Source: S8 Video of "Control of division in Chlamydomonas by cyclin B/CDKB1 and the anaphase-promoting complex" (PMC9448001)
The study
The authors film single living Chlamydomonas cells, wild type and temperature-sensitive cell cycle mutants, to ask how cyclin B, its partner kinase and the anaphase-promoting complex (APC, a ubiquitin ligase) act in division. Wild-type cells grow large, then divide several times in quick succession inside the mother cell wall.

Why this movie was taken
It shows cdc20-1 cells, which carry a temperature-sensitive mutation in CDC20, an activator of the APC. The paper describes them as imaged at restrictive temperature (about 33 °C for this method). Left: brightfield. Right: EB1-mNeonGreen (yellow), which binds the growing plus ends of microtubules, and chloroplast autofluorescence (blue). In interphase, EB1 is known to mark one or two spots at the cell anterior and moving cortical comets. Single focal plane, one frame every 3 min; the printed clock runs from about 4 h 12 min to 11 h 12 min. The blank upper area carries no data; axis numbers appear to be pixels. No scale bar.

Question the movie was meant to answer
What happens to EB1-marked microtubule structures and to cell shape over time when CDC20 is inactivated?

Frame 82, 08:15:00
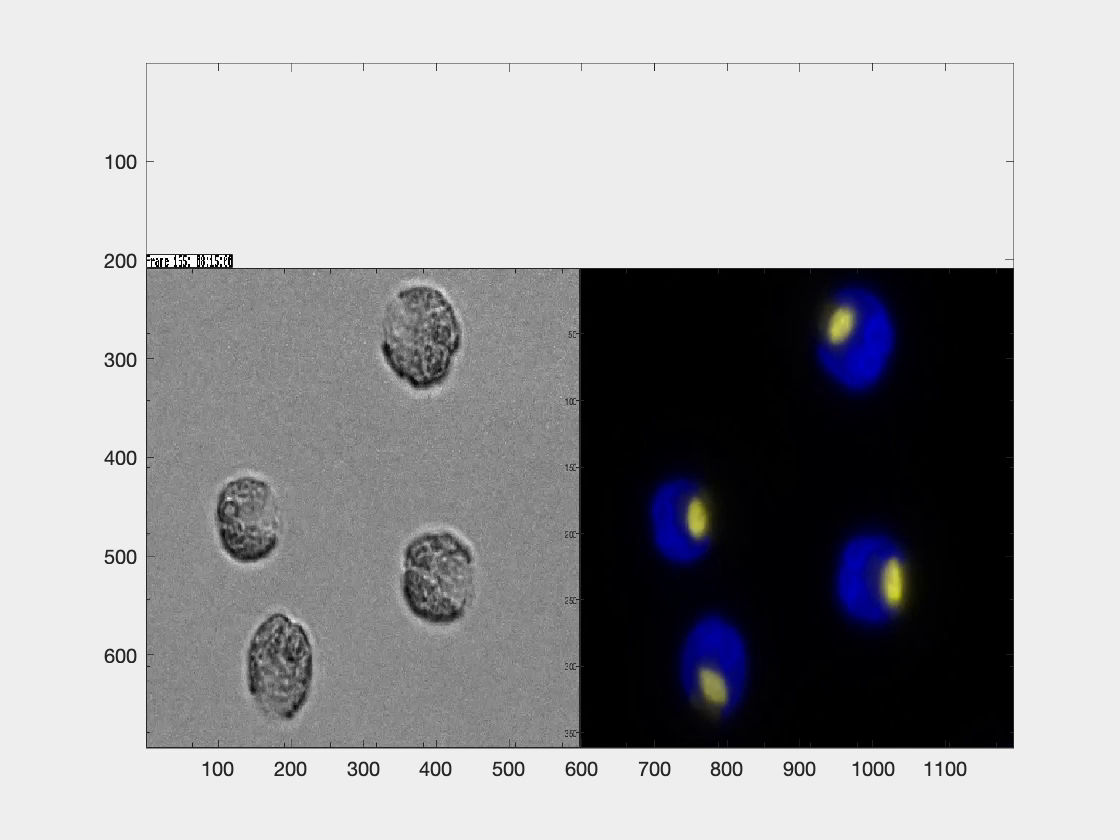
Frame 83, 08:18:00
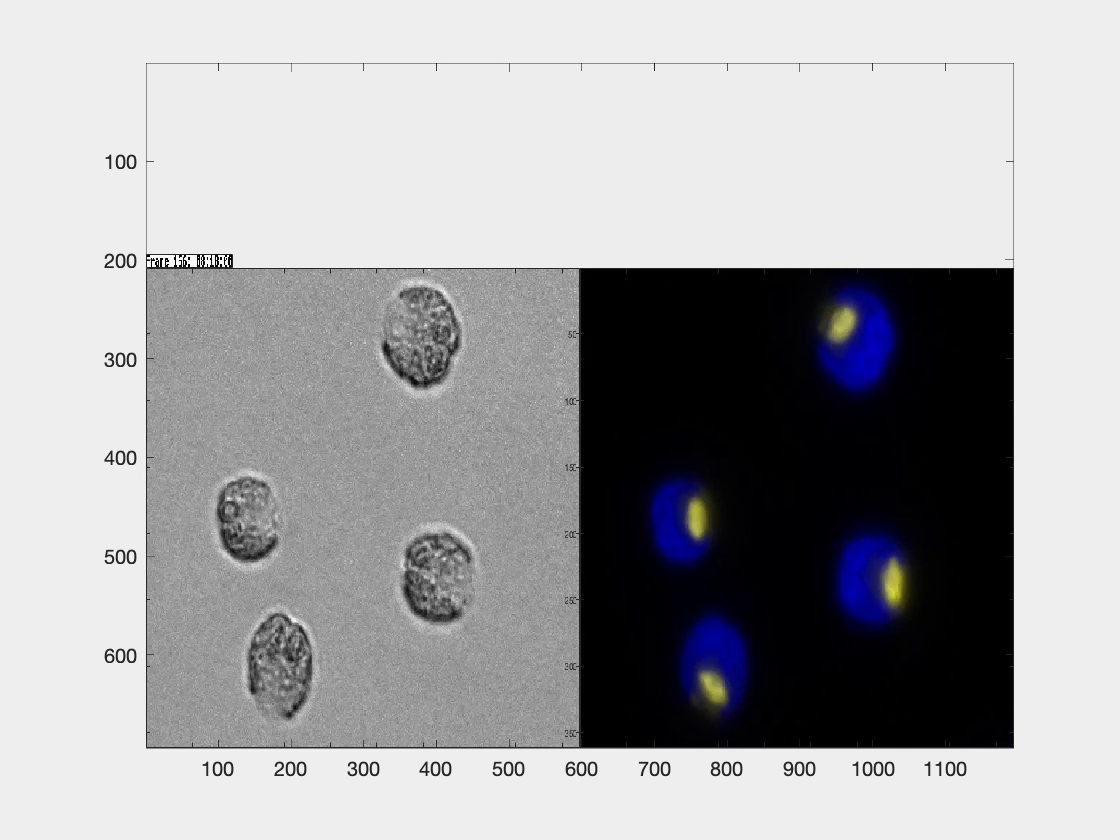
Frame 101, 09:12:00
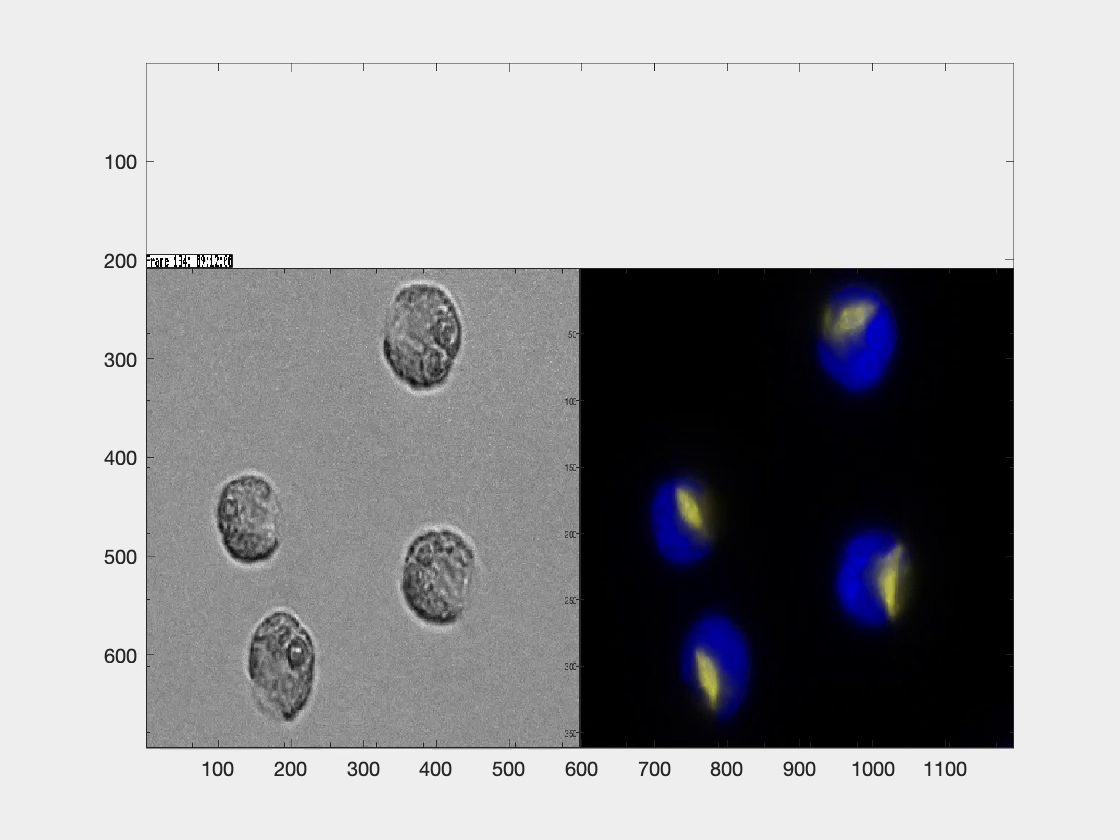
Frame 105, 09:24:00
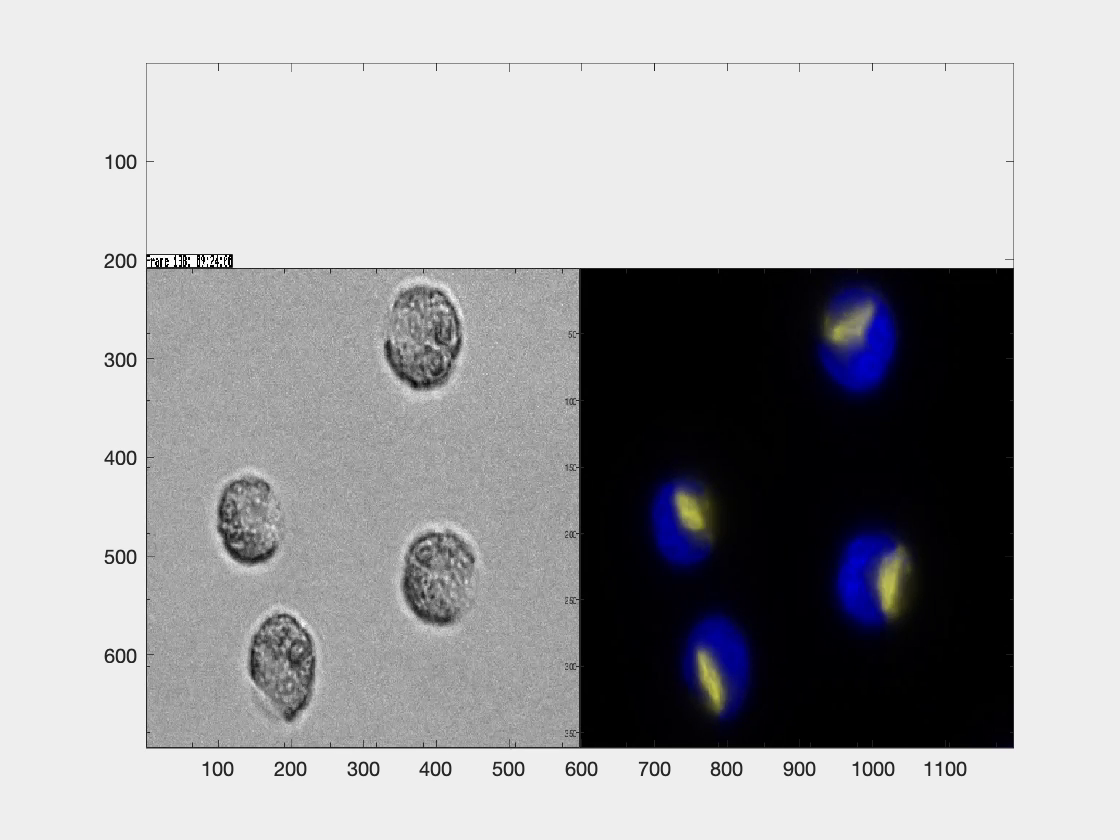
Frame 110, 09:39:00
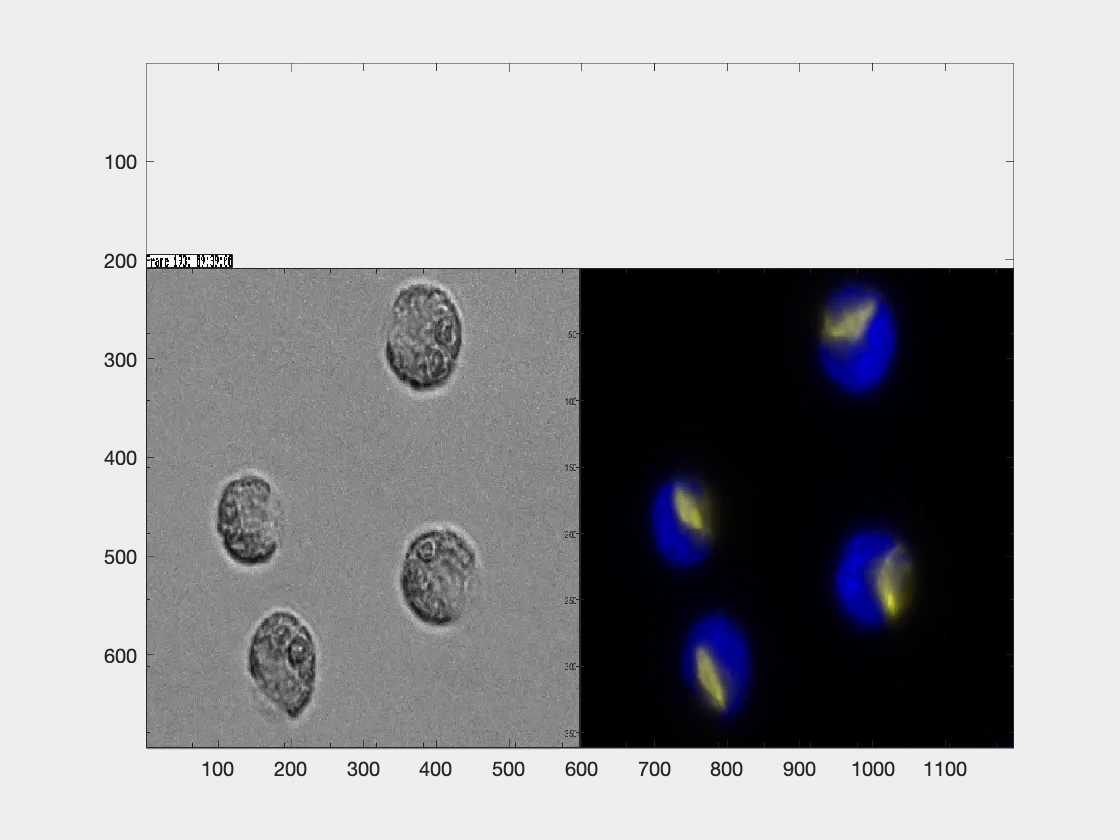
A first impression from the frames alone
Pyrenoid pairing and a posterior notch develop while one undivided mitotic array persists. Seen: the single pyrenoid-like ring lengthens as the spindle-like EB1 mass forms. By about frame 81-82 two bodies flank a posterior notch, and two rings stay recognisable for roughly two hours while EB1 never separates into two. The elongated cell also gains a smaller second ring. Known: wild-type pyrenoids and chloroplasts divide around cytokinesis. Inference: chloroplast and pyrenoid division may start from mitotic entry rather than from anaphase or APC-CDC20 activity, so the organelle and nuclear cycles partly uncouple.

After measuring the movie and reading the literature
Pyrenoid appears to split in a mitosis-blocked cell
In one clearly seen algal cell of a mutant blocked in mitosis (two of its three neighbours probably agree), the pyrenoid, the carbon-fixing body of the chloroplast, stretches and appears to become two beside a small pinch at the rear, although the mitotic array never splits and the cell does not divide.

Limits first. No marker, z-stack or DNA signal is available for these cells, and the one cdc27-6 cell, the nearest comparison, does not clearly split its pyrenoid in about two hours (0 of 1).

The reader's observation on the top cell holds by eye in two channels. A single pyrenoid, seen as a ring in brightfield and as a dark core with a bright rim in chlorophyll, lengthens as the spindle appears. EB1 is polar at frame 71 and a compact mass at 72; the core is long at 71-75 and two cores are present by 77-79. A posterior notch is seen between them from about 78. Both bodies stay recognisable for about two hours. EB1 remains one mass, but from about 95 it spreads and later becomes one anterior focus, so it is not a spindle throughout.

Across the movie, pairing is clear in 1 of 4 cells and probable in 2: the left cell in chlorophyll by 89-101 and the elongated cell in brightfield from 71-73. The right cell cannot be counted. Measurement is weaker than the pictures. Outline solidity falls in the top cell, then partly recovers; notch depth is sub-pixel and near pre-mitotic maxima in three cells; the core counter never found two at once in the top cell, though it did in wild type. Fig 10 shows a plain posterior notch in 1 further cdc20-1 cell, without comment in the passages read.

The interpretation is partly supported. In the wild-type cell filmed, the pyrenoid elongates before the spindle forms and two bodies are plain when the furrow forms. Starting before anaphase is therefore ordinary; the addition is that two bodies can form and persist without visible division of the array. Cause is untested. In cycb1-5 one ring stays single for many hours and no posterior notch is seen, but late frames are unreadable. Timing after the spindle varies between cells, so a size or late-G1 timer fits as well as mitotic entry. Leakiness is also open: the paper reports sporadic escapers beside a single DNA mass.

The nearest paper opened is the KEY1 study, where the wild-type pyrenoid dissolves and re-condenses around chloroplast division. What remains new is pairing under a cdc20 arrest. Several likely papers could not be read, and Figs 4A and 11B were not opened. I judge this a real small detail and a new case of a known kind, to be tested with tagged Rubisco, a DNA marker and z-stacks in cdc20-1, cdc27-6 and cycb1-5.

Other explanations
Estimates, not exclusive of each other.
1. One folded or tilted pyrenoid seen twice (about 15%). For: single plane, unreadable frames 74-76. Against: two separate dark cores with a bright bridge for about two hours and a notch between them.
2. Rolling or focus change reveals a second pyrenoid already present (about 5-10%). For: no z-stack. Against: one ring is followed through elongation; cells change at different times.
3. Leaky allele or partial escape (about 25%). For: paper reports sporadic 4C escapers; cdc27-6 0 of 1. Against: no second spindle or EB1 furrow line in the top cell.
4. A size or late-G1 timer that only coincides with mitotic entry (about 40%). For: wild-type elongation starts up to about 30 min before the spindle; the left cell's second core comes late and variably after its spindle. Against: cycb1-5 cells grow for hours with no split seen while readable.
5. Notch from mechanical deformation by the array or swelling (about 20%). For: notch depth is near measurement noise. Against: it lies between the two pyrenoids, as the wild-type furrow does, and is plain in Fig 10.

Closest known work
Nearest paper opened: PMC13086578 (KEY1 kinase; passages). In wild type the pyrenoid dissolves before each chloroplast division, often through small intermediates, then re-condenses. Same: pyrenoid changes tied to Chlamydomonas division. Different: no APC or mitotic arrest in the passages read; the top cell shows elongation and two bodies, though frames 74-76 could hide a dissolution step. Left as new: pyrenoid pairing in a cdc20-1 cell whose mitotic array stays undivided.
PMC9448001 (source; opened by passage): stable spindles, single DNA mass, unremarked notch in Fig 10; organelles not discussed in passages read.
PMC12462475 (CURT1; passages): chloroplast division plane and symmetry; no mitotic arrest in passages read.
PMC5898267 (Trypanosoma cyclin B; abstract only): kinetoplast segregates before the nucleus, a comparable separation in another organism.
PMC5671343 (id guessed from memory for the liquid-like pyrenoid paper): not in the open collection. Other remembered leads (Onishi; Sumiya; Atkins and Cross; Tulin and Cross) were not found or read.

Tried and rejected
Automatic count of enclosed dark cores: works on single pyrenoids and finds two in wild type at frame 34, but never two at once in the top cell. Line profiles: first line missed the cores; second gave positive ridges before splitting too, so it does not discriminate; its kymograph was read by eye for the left cell only. Hull notch depth: sub-pixel, within or near pre-mitotic maxima in 3 of 4 cells, transient in the left cell. Largest EB1 jump as spindle onset: failed for top and left cells. esp1 not scored.

